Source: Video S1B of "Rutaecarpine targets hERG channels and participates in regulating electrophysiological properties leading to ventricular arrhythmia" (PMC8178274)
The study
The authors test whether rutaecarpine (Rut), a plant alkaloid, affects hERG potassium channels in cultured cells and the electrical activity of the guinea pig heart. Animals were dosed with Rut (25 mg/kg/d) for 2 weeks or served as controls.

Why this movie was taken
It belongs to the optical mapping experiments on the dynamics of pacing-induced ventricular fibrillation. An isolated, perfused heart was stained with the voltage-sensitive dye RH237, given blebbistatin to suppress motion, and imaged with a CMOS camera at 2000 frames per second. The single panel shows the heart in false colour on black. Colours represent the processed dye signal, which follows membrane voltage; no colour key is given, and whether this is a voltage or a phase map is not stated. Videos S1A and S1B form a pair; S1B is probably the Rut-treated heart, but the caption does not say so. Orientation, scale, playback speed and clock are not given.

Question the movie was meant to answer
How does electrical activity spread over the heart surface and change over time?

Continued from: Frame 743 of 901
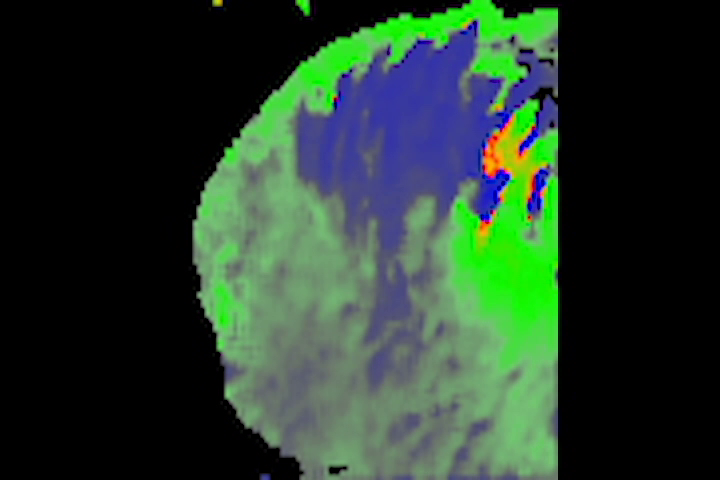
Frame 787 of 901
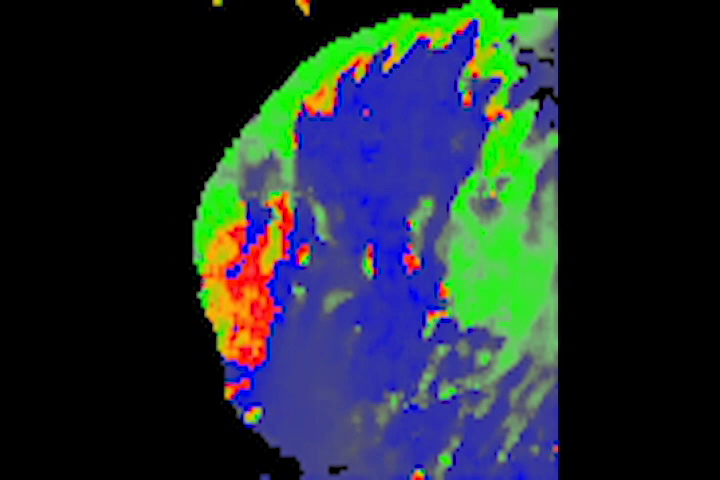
The ventricular myocardium completes its late-phase step, but the lobe now splits from its neighbours. The tongue, lower ventricle and the lobe's inner tissue advance into late phase. The lobe's outer tissue slips backwards from a small patch at its edge, spreads inward and upward, mostly mid-interval, then slows where it meets the advancing tissue at the cycle boundary. One cycle ago this reversal came slightly later in the sequence and was more abrupt, but took in a similar share of the lobe, a little under half, so the outer lobe slips reproducibly. The lower ventricle beneath the tongue, which then formed a backward belt, this time keeps pace and only scattered islands reverse. That variability suggests changes in timing or signal shape from cycle to cycle, and argues against a fixed line of slow conduction there.

Beside the large region, the early streaks move on while the late ones vanish, mostly leaving far-side tissue in mid-cycle. Phases still converge along that border, but the partial turn is lost without closing, weakening the case for re-entry there.

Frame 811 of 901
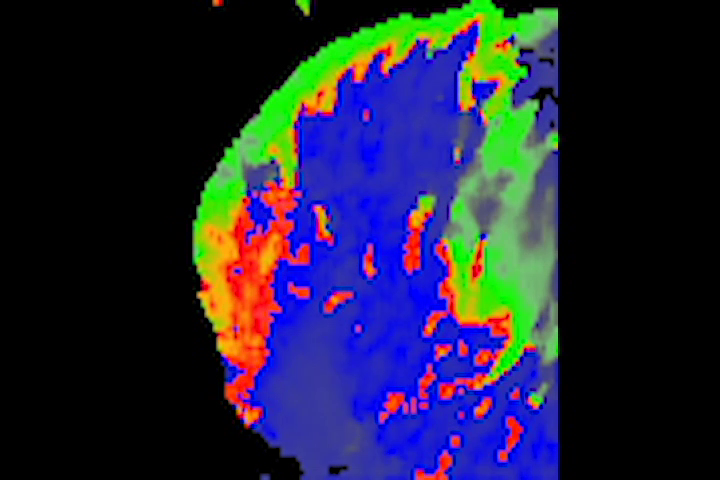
The far-side myocardium now splits around the cycle as the lobe did. Its upper and outer tissue moves forwards toward late phase, while its lower, tongue-side corner slips backwards. The reversal starts at that corner, runs up and along the border with the tongue, then spreads inward more slowly as a wedge; a separate streak reverses inside the tissue. Islands in the lower ventricle reverse earlier, and those in the tongue follow. Some were nearly late already, yet swing the long way back to the cycle boundary, as weak or mixed voltage loops near the phase centre might.

A far-side arc also reversed at frames 237 and 521, each nearly 290 movie frames apart. This part of the ventricle therefore lags reproducibly, and frame 787's case against persistent delay was too broad; locally slow conduction or late recovery remains possible.

The lobe barely changes, but the boundary between rim and large region joins its base. The new convergences at the upper ends of the far-side reversals show no turn, so re-entry remains unsupported.

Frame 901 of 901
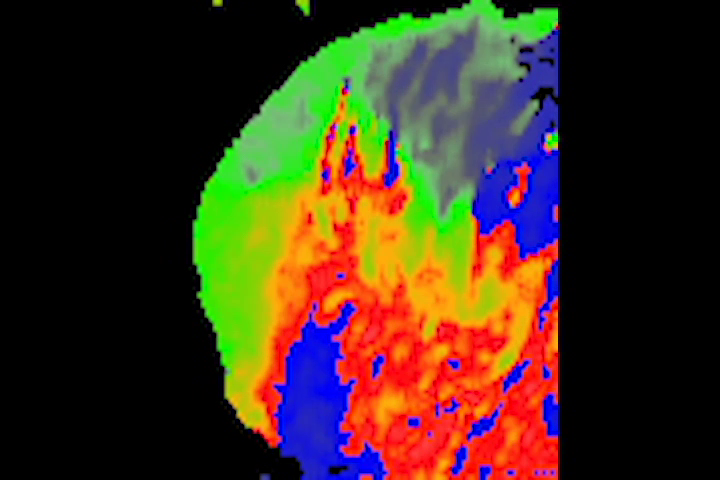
The ventricular myocardium starts a fourth pass as the movie ends. The tongue crosses the cycle boundary in scattered islands that multiply and merge, mostly mid-interval. The lobe moves forward from early phase to mid-cycle, and its base convergence disappears. Only the far-side half of the large region leads this time, and much of it gets there by slipping back from late phase toward mid-cycle; its lobe-side half is still crossing the boundary, with late strands between early strips pushed in from the rim. A late pocket beside the lobe, about where the small region lay, lags most.

Frames 305 and 595 began similarly, each about 290 movie frames apart, but with the whole region ahead. A lasting regional difference in timing or signal shape remains likely. Delayed repolarisation, including through IKr, is only one candidate.

The upper far-side tissue turns late again. Around the convergence at its tongue-side end, phases advance in the same sense as at frame 661, but the movie stops before any turn closes. It shows recurrent, regionally staggered activity without a demonstrated rotor, and cannot reveal rutaecarpine's effect without treatment identity and a control comparison.

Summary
Ventricular myocytes excite their neighbours through gap junctions, then repolarise through potassium currents including IKr. RH237 reports the combined voltage signal, and the ordered classes make this probably a phase map. Frames 1–5 show flat regions, then a patchwork too fine for independent firing. The companion movie S1A opens the same way, so this is probably the start of the processing plus noise at the cycle boundary. By frame 119 the myocardium is running through a recurring cycle. The large region is usually ahead, the tongue follows down the ventricle, and the lobe and far-side tissue usually lag, catching up partly by slipping backwards in phase (frames 209–305, 497–521, 787–811). The tissue then gathers near one phase, probably a quiet spell, before the next pass (frames 305, 595 and 901). Passes are about 280 movie frames apart. A new image appears only every third movie frame, so a cycle is about 93 images: 47 ms, or 21 Hz, if each is one camera frame. Phases often converge at region borders, yet none of the longest-lived convergences turns through more than about two thirds of a rotation.

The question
The movie answers this partly. In each pass mid-cycle spreads as a smooth gradient from the large region's border down the tongue and outward to the lobe and far side, over roughly 20 to 40 images, which at camera speed is 10 to 20 ms and fast enough for conduction. In the third pass the lower ventricle also starts by itself. Late phase instead appears almost together along the tongue, in separate patches (frames 443–471, 721–743). I therefore cannot choose between a travelling front and staggered recovery. The far-side convergence shows only partial turns (frames 661–743), lost by frame 787. I see neither a sustained rotor nor clearly wandering wavelets, although processing could hide them. The pattern is regular, but the cycle is much shorter than the refractory periods near 130 ms of rapidly paced guinea pig hearts [PMC5322976], so fast, organised fibrillation fits better than ordinary tachycardia if no camera frames were skipped. In S1A the active tissue makes about four turns in the same number of images, against three here. A slower rhythm would fit longer refractoriness, but with one heart each and no confirmed treatment, this says nothing firm about rutaecarpine.

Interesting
First, the large region is ahead at the restarts (frames 305 and 595, only its far-side half at 901). It could lie near a focus or an exit from deeper re-entry, or differ in action potential duration. But only a half to two thirds of it completes a turn in each of the first two crossings, and strips in between slip back instead, so an off-centre signal shape could produce the lead. My confidence in a true timing lead is low to moderate. Raw voltage traces, activation and repolarisation maps, and an IKr blocker such as E-4031 would help.

Second, only about half to three fifths of the surface completes each turn. The outer lobe and a lower far-side arc slip backwards in each cycle, the rim and small region never complete one, and the tissue beneath the tongue forms a backward belt around frames 209 and 497 but keeps pace at 787. This might reflect slow conduction with changing recovery, or merely weak signals. My confidence is low to moderate; repeat the phase analysis with amplitude masking and check longer traces for alternans.

Third, the large region advances in aligned strips (frames 595, 661 and 901). Coupling is stronger along fibres in ventricular muscle, so they might follow fibres. This is a guess, testable with diffusion imaging or histology of the same heart.

